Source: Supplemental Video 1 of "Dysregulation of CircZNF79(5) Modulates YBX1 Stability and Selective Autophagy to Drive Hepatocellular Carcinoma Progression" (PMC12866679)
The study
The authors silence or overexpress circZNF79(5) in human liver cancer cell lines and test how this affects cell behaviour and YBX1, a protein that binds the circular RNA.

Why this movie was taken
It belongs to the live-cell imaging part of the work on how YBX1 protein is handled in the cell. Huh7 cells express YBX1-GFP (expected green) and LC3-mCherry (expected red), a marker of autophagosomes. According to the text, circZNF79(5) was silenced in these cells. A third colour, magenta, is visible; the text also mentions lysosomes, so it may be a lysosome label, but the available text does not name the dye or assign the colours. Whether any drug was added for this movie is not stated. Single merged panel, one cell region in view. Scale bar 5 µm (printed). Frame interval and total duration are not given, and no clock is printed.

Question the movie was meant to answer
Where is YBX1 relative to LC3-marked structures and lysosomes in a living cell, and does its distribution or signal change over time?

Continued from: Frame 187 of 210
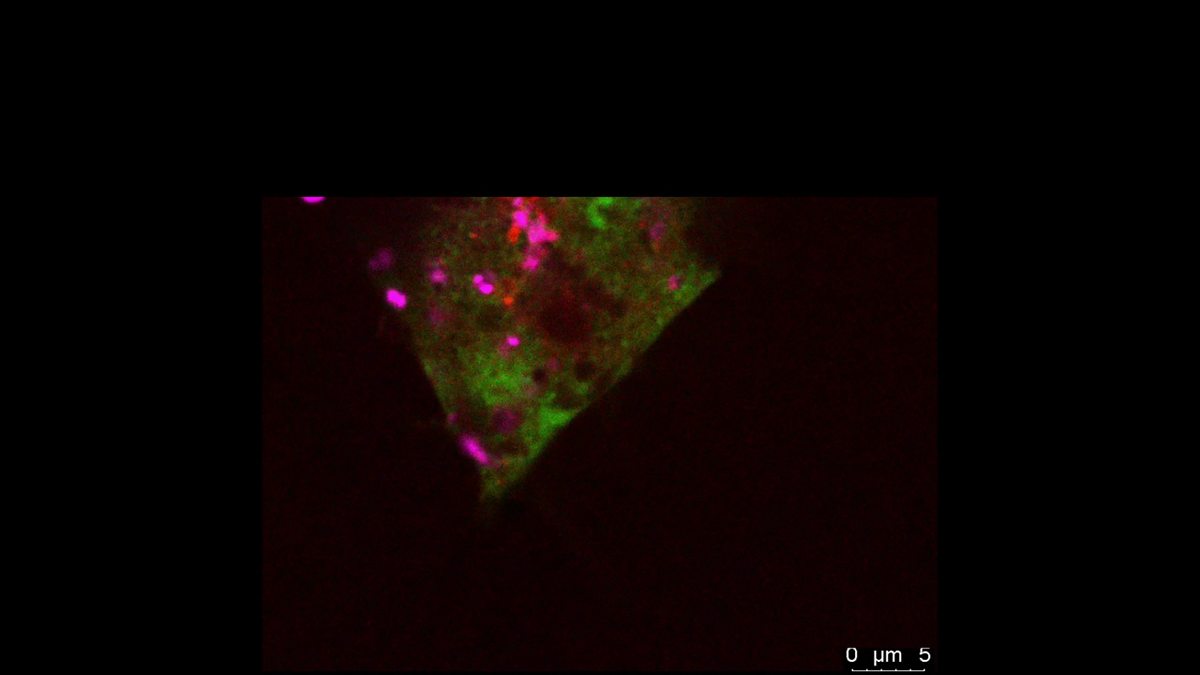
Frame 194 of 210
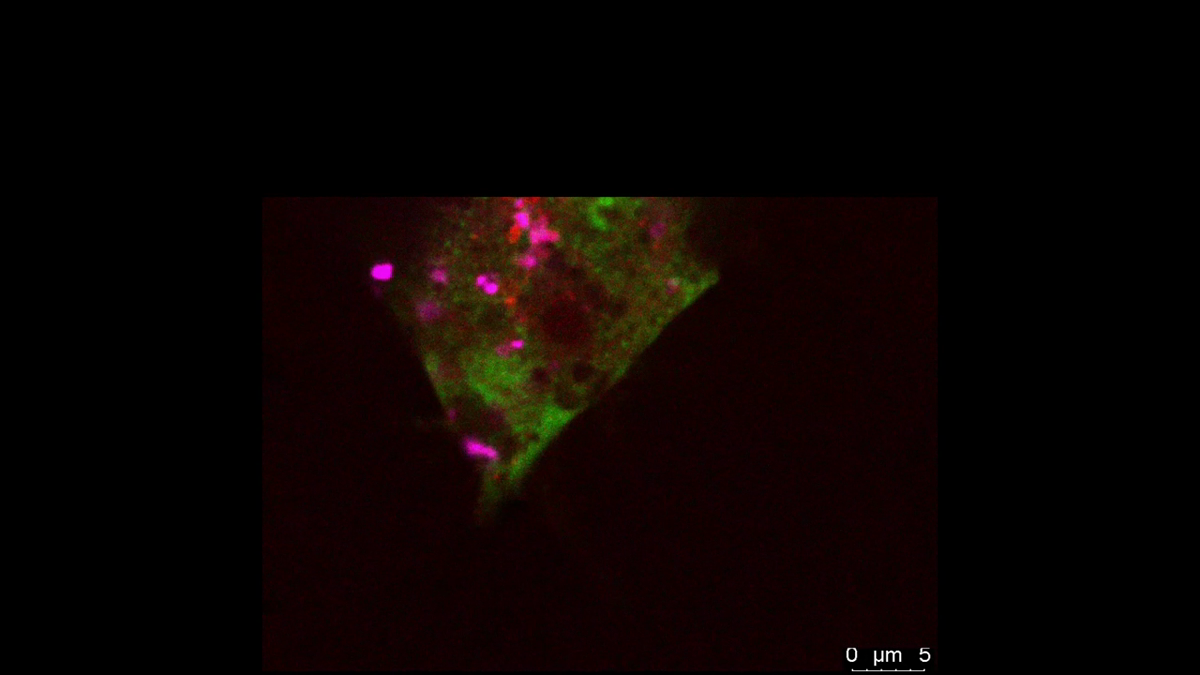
The swollen, probably lysosomal body nearly loses its label in one abrupt step, probably a new time point, leaving a faint trace within a YBX1-poor zone that now reaches the thin margin. Emptying or rupture could do this, but YBX1-GFP does not fill the space, so the body more likely lies partly above or below the focal section, perhaps beside other vacuoles. Its LC3 spot is still missing.

Along the margin, the elongated body pivots by roughly 30° without leaving the tip region. A bright body now sits about 2 µm farther from the tip than the last bright one. That could be a reversed run, fitting bidirectional transport, or the dim body seen closer by brightening as it enters focus.

YBX1 forms a denser band along the opposite edge toward the tip, again suggesting local redistribution or focus. Deeper in, the labelled pair shifts only about 0.3 µm toward the LC3 compartment, without visible mixing.

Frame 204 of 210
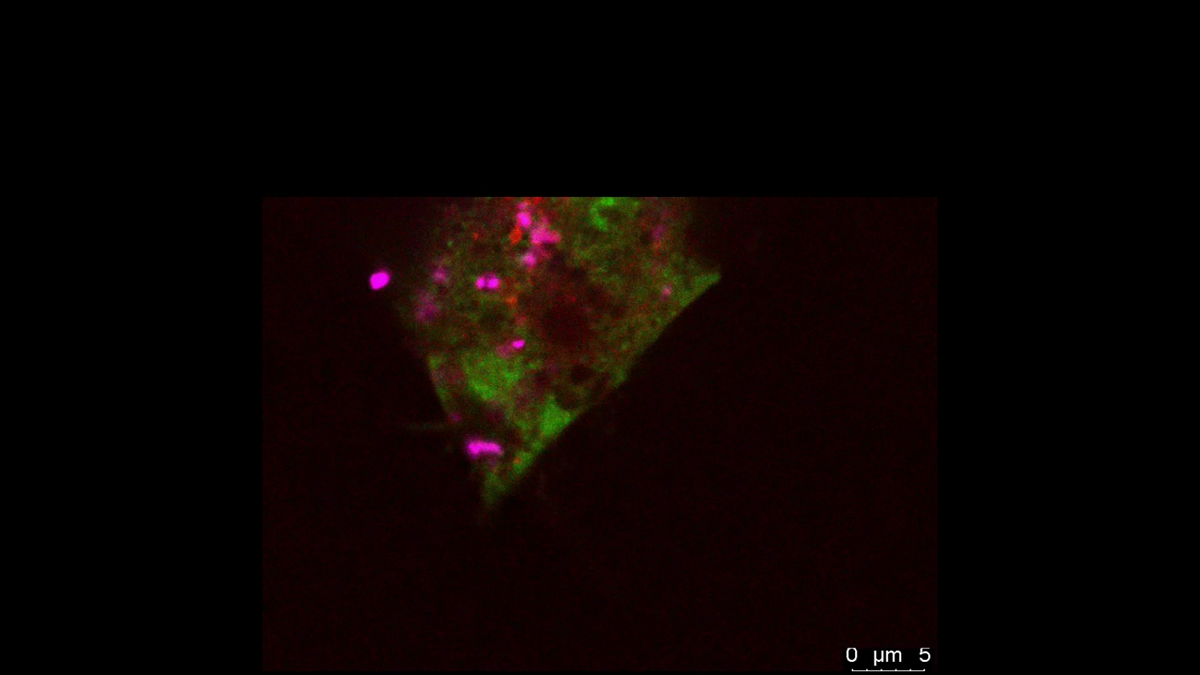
YBX1-GFP separates into distinct cytoplasmic patches in one abrupt step, probably a new time point. A rounded, YBX1-poor zone carrying faint third label now lies between the central patch and the one at the opposite edge. A dim vesicle entering the focal section probably displaces YBX1 there, so the denser edge band in my last note looks like a transient view rather than lasting redistribution. YBX1 is not concentrated at any labelled, probably lysosomal, body, although acid quenching could still hide delivery.

The cell also holds a thin process out from its thin margin near the tip. It was barely detectable over the previous two time points and now carries clear YBX1 along about 3.5 µm, so it is probably a filopodium or retraction fibre that has grown, filled or come into focus.

The swollen body has not regained its label, leaving focus, movement or emptying unresolved. Beside it, the elongated body turns again and shows several lobes, so it may be a chain of touching vesicles rather than one tubule. Along the margin, the bright body moves only about 0.6 µm toward the tip. Deeper in, the labelled pair turns in place near the LC3 spot without visible mixing, which fits a loose tether or simple crowding.

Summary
In autophagy, LC3-coated membranes enclose cargo and fuse with lysosomes, where acid and proteases act on it. In this Huh7 cell, YBX1-GFP stays mainly cytoplasmic from frame 1 to 204, while LC3 structures and labelled, probably lysosomal, bodies move through or beside it. The movie holds each of 21 time points for ten frames; real times are unknown.

A swollen labelled body near the tip stays low in YBX1. An LC3 spot repeatedly meets and leaves its rim (frames 1-151), is missing from frame 164, and is never seen to fuse. The body's label nearly vanishes at frame 194, probably through focus or movement, though emptying is possible. Deeper in, an LC3 ring resolves at frame 97 beside a labelled cluster, whose two bright bodies turn, draw back slightly (151) and return (164) without visible mixing. Bright LC3 covers up to four times more area around frame 127 than at frames 31 or 204; LC3 recruitment or focus could explain this. Labelled bodies along the thin margin rearrange, suggesting bidirectional transport if their identities hold.

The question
The movie answers partly. YBX1 is mainly diffuse and patchy in cytoplasm outside the labelled bodies and the LC3 ring. On average it is about a fifth to a quarter lower at labelled bodies than in cytoplasm, and no higher at most bright LC3 structures; frames 51, 105 and 151 show this best. Overlap with LC3 at the swollen body's rim (frames 51, 61, 74, 84, 134) is intermittent and could come from adjacent YBX1-rich cytoplasm, though at frame 61 it exceeds most of its surroundings. Total YBX1 signal in the imaged part of the cell dips slightly by frame 43, rises by about a third by frame 114 and ends within 5% of its start, so there is no net loss; diffuse LC3 rises and falls in parallel, which points to focus. Delivery is still not excluded: EGFP is dimmed by acid, although some of its signal survives at pH 5.5-6.5 (PMC4207750), and proteases could remove YBX1. Focus shifts, the unnamed third label, unknown timing and the lack of a control cell prevent conclusions about degradation or the effect of circZNF79(5) silencing.

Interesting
First, a curved YBX1-rich structure about 2 µm across keeps its place deep in the cytoplasm from start to finish. Its contrast with neighbouring cytoplasm rises from about 2.5- to 3.6-fold between frames 43 and 97 and stays above 3-fold, without LC3 enrichment. It could be YBX1 wrapped around an organelle or a stable RNA-protein assembly. I am fairly sure it persists, but unsure whether it gains YBX1 or comes into focus. Photobleaching recovery, with RNA, stress-granule and ER markers, would test this.

Second, the LC3 ring and labelled cluster stay neighbours despite turning (frames 97-187); at frame 151 dim label still fills the gap. This could reflect loose tethering with delayed fusion, or crowding. Confidence is moderate for proximity, low for tethering. Fast volumetric imaging with a named lysosome marker, and depletion of HOPS, which autophagosome-lysosome fusion needs (PMC4510706), or syntaxin 17, would help.

Third, LC3 faintly outlines the swollen body from frame 1 to about 144, roughly 20-50% above nearby cytoplasm, suggesting an autolysosome or LC3 attached to a single membrane. Confidence is moderate for the rim, low for its cause. Correlative electron microscopy and loss of ATG16L1's WD40 domain, needed for LC3 lipidation at single membranes (PMC5813257), versus FIP200 could separate these.

